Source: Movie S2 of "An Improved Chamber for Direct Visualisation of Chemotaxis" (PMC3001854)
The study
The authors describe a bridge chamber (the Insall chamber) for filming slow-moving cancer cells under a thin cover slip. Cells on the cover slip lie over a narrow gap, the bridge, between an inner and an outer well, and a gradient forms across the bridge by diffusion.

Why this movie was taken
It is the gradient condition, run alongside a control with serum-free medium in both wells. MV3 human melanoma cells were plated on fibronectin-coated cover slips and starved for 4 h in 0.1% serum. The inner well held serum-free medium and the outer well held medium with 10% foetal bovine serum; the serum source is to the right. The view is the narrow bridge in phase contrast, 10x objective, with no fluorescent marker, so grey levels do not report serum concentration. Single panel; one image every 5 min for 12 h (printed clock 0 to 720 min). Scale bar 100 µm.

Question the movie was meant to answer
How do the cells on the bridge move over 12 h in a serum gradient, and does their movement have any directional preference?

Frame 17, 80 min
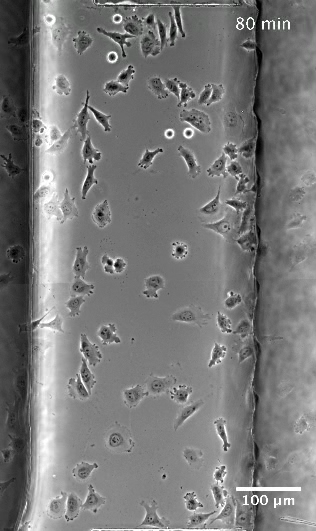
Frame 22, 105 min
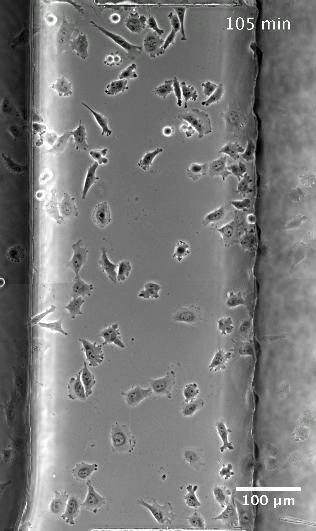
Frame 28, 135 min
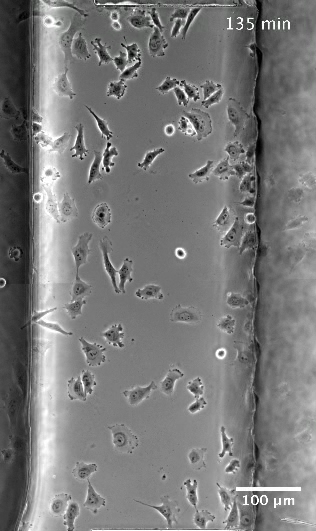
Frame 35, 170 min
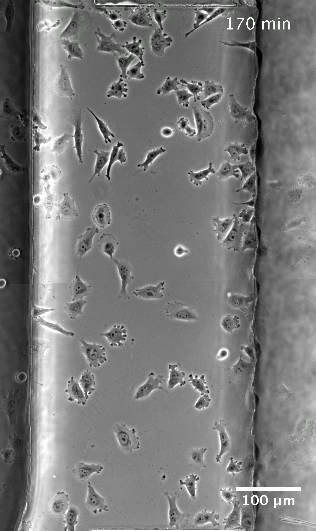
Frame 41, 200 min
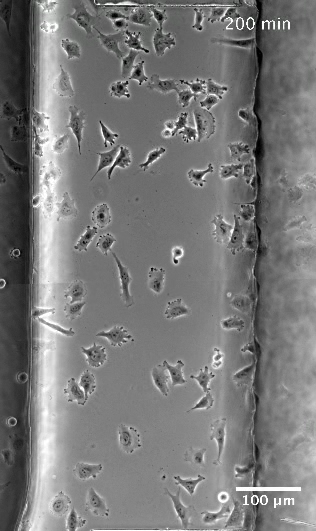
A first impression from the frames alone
A broad flat cell glides steadily toward serum for hours, then stops advancing once it elongates along the bridge. The notes describe movement as episodic front-and-tail steps and do not follow this cell. It hardly moves until about 80 min. It then shifts toward serum by a little in almost every sampled frame until about 300 min, roughly 40 µm in total by eye, with no long tail and no visible tail snap. After it becomes a spindle along the bridge (about 305–325 min) it gains almost no ground toward serum up to 720 min. So the most obviously polarised shape was its least directional state. A wide edge may compare serum across the gradient better than a narrow spindle whose two ends see similar concentrations. This is one cell, so chance persistence remains possible.

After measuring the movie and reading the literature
A cell crawls toward serum, then turns sideways
One melanoma cell crept about 33 µm toward serum behind a broad ruffled edge, then stretched across the gradient and crept about 58 µm sideways at a similar average pace, so it changed direction rather than losing it.

What cannot be tested here comes first. There is one gradient movie, one cell with this history, no polarity marker and no measured serum gradient. Why the cell turned is therefore inference.

The cell is real and the first half of the account holds. It starts very flat and almost round, and barely moves for 80 min. From frame 17 to 61 its centroid goes 33 µm toward serum, 11 of 11 20-min steps in that direction, without a long tail. Stage drift is negligible.

The second half needs correcting. After about 320 min the cell gains no more ground toward serum and loses 9 µm. But in the same 400 min it travels 58 µm along the bridge, 19 of 20 steps the same way, at 0.146 µm/min on average against 0.162 before. It slows late, from 0.211 to 0.071 µm/min. It turned, and the turn was under way in frames 49-61, before it was a spindle.

Nor was the flat cell unpolarised. From about frame 11 ruffles mark its serum-facing margin, though a weak bias to that side exists from frame 1. Later, ruffles gather at the lateral corners, the cell is drawn out between them, the upper end forks and the lower end fans out.

Is flat shape better for following serum? With this cell included, flat cells drift 0.043 µm/min serumward and spindles 0.014. Without it they are 0.030 and 0.036, both intervals spanning zero, and intermediate shapes drift most, 0.096. Of six other long flat tracks, one gained more than 20 µm. The claim rests on this cell, but power is low and a modest effect is not excluded.

The first bout is not unusual. Two of 8 other long-tracked cells here gained at least as much in 220 min, and so did 1 of 8 in the control without a gradient. Serum guidance of the bout is likely, not shown.

Elongated cells travel along their own axis in both movies, so one lying along the bridge gains little toward serum. This is not special to spindles, since flat and compact outlines do so almost as much. A neighbour gained 68 µm serumward, drifting up the bridge too, while this cell went sideways, which argues against a lost gradient.

The source paper reports population bias; its Fig 6 shows a daughter cell stretched across the gradient at 20 h and displaced serumward by 24 h. Shape-dependent chemotaxis has been examined in 3D, and cited theory favours cells lying across a gradient as sensors. What is left as new is one cell's path.

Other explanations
1. Flat shape compares serum better than a spindle (first reader). About 0.1.
- For: this cell, 0.152 then -0.022 µm/min serumward. With it included, flat cells drift 0.043 (95% CI 0.002 to 0.096; 16 tracks), spindles 0.014 (-0.03 to 0.078; 15 tracks), control flat cells 0.006 (-0.036 to 0.044; 17 tracks), which is the direction the first reader predicted.
- Against: without this cell, flat 0.030 (-0.007 to 0.082; 15 tracks, 98 steps) and spindle 0.036 (-0.034 to 0.105; 13 tracks, 34 steps) do not differ. Intermediate shapes drift most, 0.096 (0.060 to 0.141; 36 tracks).
- Of 6 other tracks of at least 25 frames that were mostly classed flat, 1 gained more than 20 µm serumward (+68) and the rest were +8, +5, +3, -5 and -13 µm. The +68 track is the neighbour, which looks compact by eye, so the shape classes are imperfect.
- Low power: a modest shape effect is not excluded.

2. Chance persistence, even in the flat phase. About 0.35. It concerns the first bout only and can hold together with the turn.
- For: a control cell went +40 µm in 220 min, straightness 0.84, 10 of 11 steps the same way; East bias at frame 1.
- Against: population drift.

3. The gradient faded after 300 min. About 0.05.
- Against: the neighbour; another cell +63 µm in f92-145; the paper's text says the gradient was stable through 24 h with slight loss of steepness.
- For: other cells tracked late gained little or moved back, for example -14 µm in f72-125. The serum gradient was not measured.

4. Stage drift or splice. Below 0.01.

5. Contact steering. About 0.05: no cell visibly touches it at the turn; contact was judged by eye, not measured.

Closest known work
Nearest opened: PMC3001854. Same cells and same movie, and Fig 6 shows a cell stretched across the gradient. It does not compare shapes. What is left as new is one described cell path.

PMC13345270 (opened, passages): splits MDA-MB-231 chemotaxis by aspect ratio and reports shape-dependent responses. Differs: 3D collagen, CXCL12, another cell line.

PMC12193095 (opened, passages): cites theory that an elliptical cell lying across a chemical gradient may estimate its direction more accurately, opposite to the first reader's argument. It is itself a model of electric-field sensing. Its cited primary source PMC3120218 was not available.

PMC13192779 (opened, passages): fibroblasts switch between force, shape and motion states; smaller cells are faster and more persistent. No chemical gradient in the passages read.

PMC4196730 (opened, passages): melanoma cells steer outward through repeated new pseudopods; no shape classes in the passages read.

PMC7164671 (opened, passages): fibroblast PDGF chemotaxis models; nothing on cell shape in the passages read.

PMC10881163 (abstract only): fibroblasts move discontinuously, keratinocytes keep a broad stable front.

PMC3365502, a fibroblast branch-and-pivot paper recalled from memory, could not be opened and remains a lead.

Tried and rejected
Nucleus template tracking: lagged behind the nucleus in overlays, dropped for the centroid.
First segmentations flooded the bright left margin or merged cells; replaced by multi-threshold splitting, which still follows mainly isolated cells.
Flat versus spindle as a class: no difference without this cell; a difference in the first reader's direction with it, intervals overlapping.
Long serumward runs as a sign of unusual steadiness: another gradient cell also reached 13 steps, and a control cell 10 steps and 40 µm.
Movement along the axis as special to spindles: flat and compact outlines do it nearly as much.
Not run: a systematic search for the flat-to-spindle sequence, population drift by time, and a measured contact test.

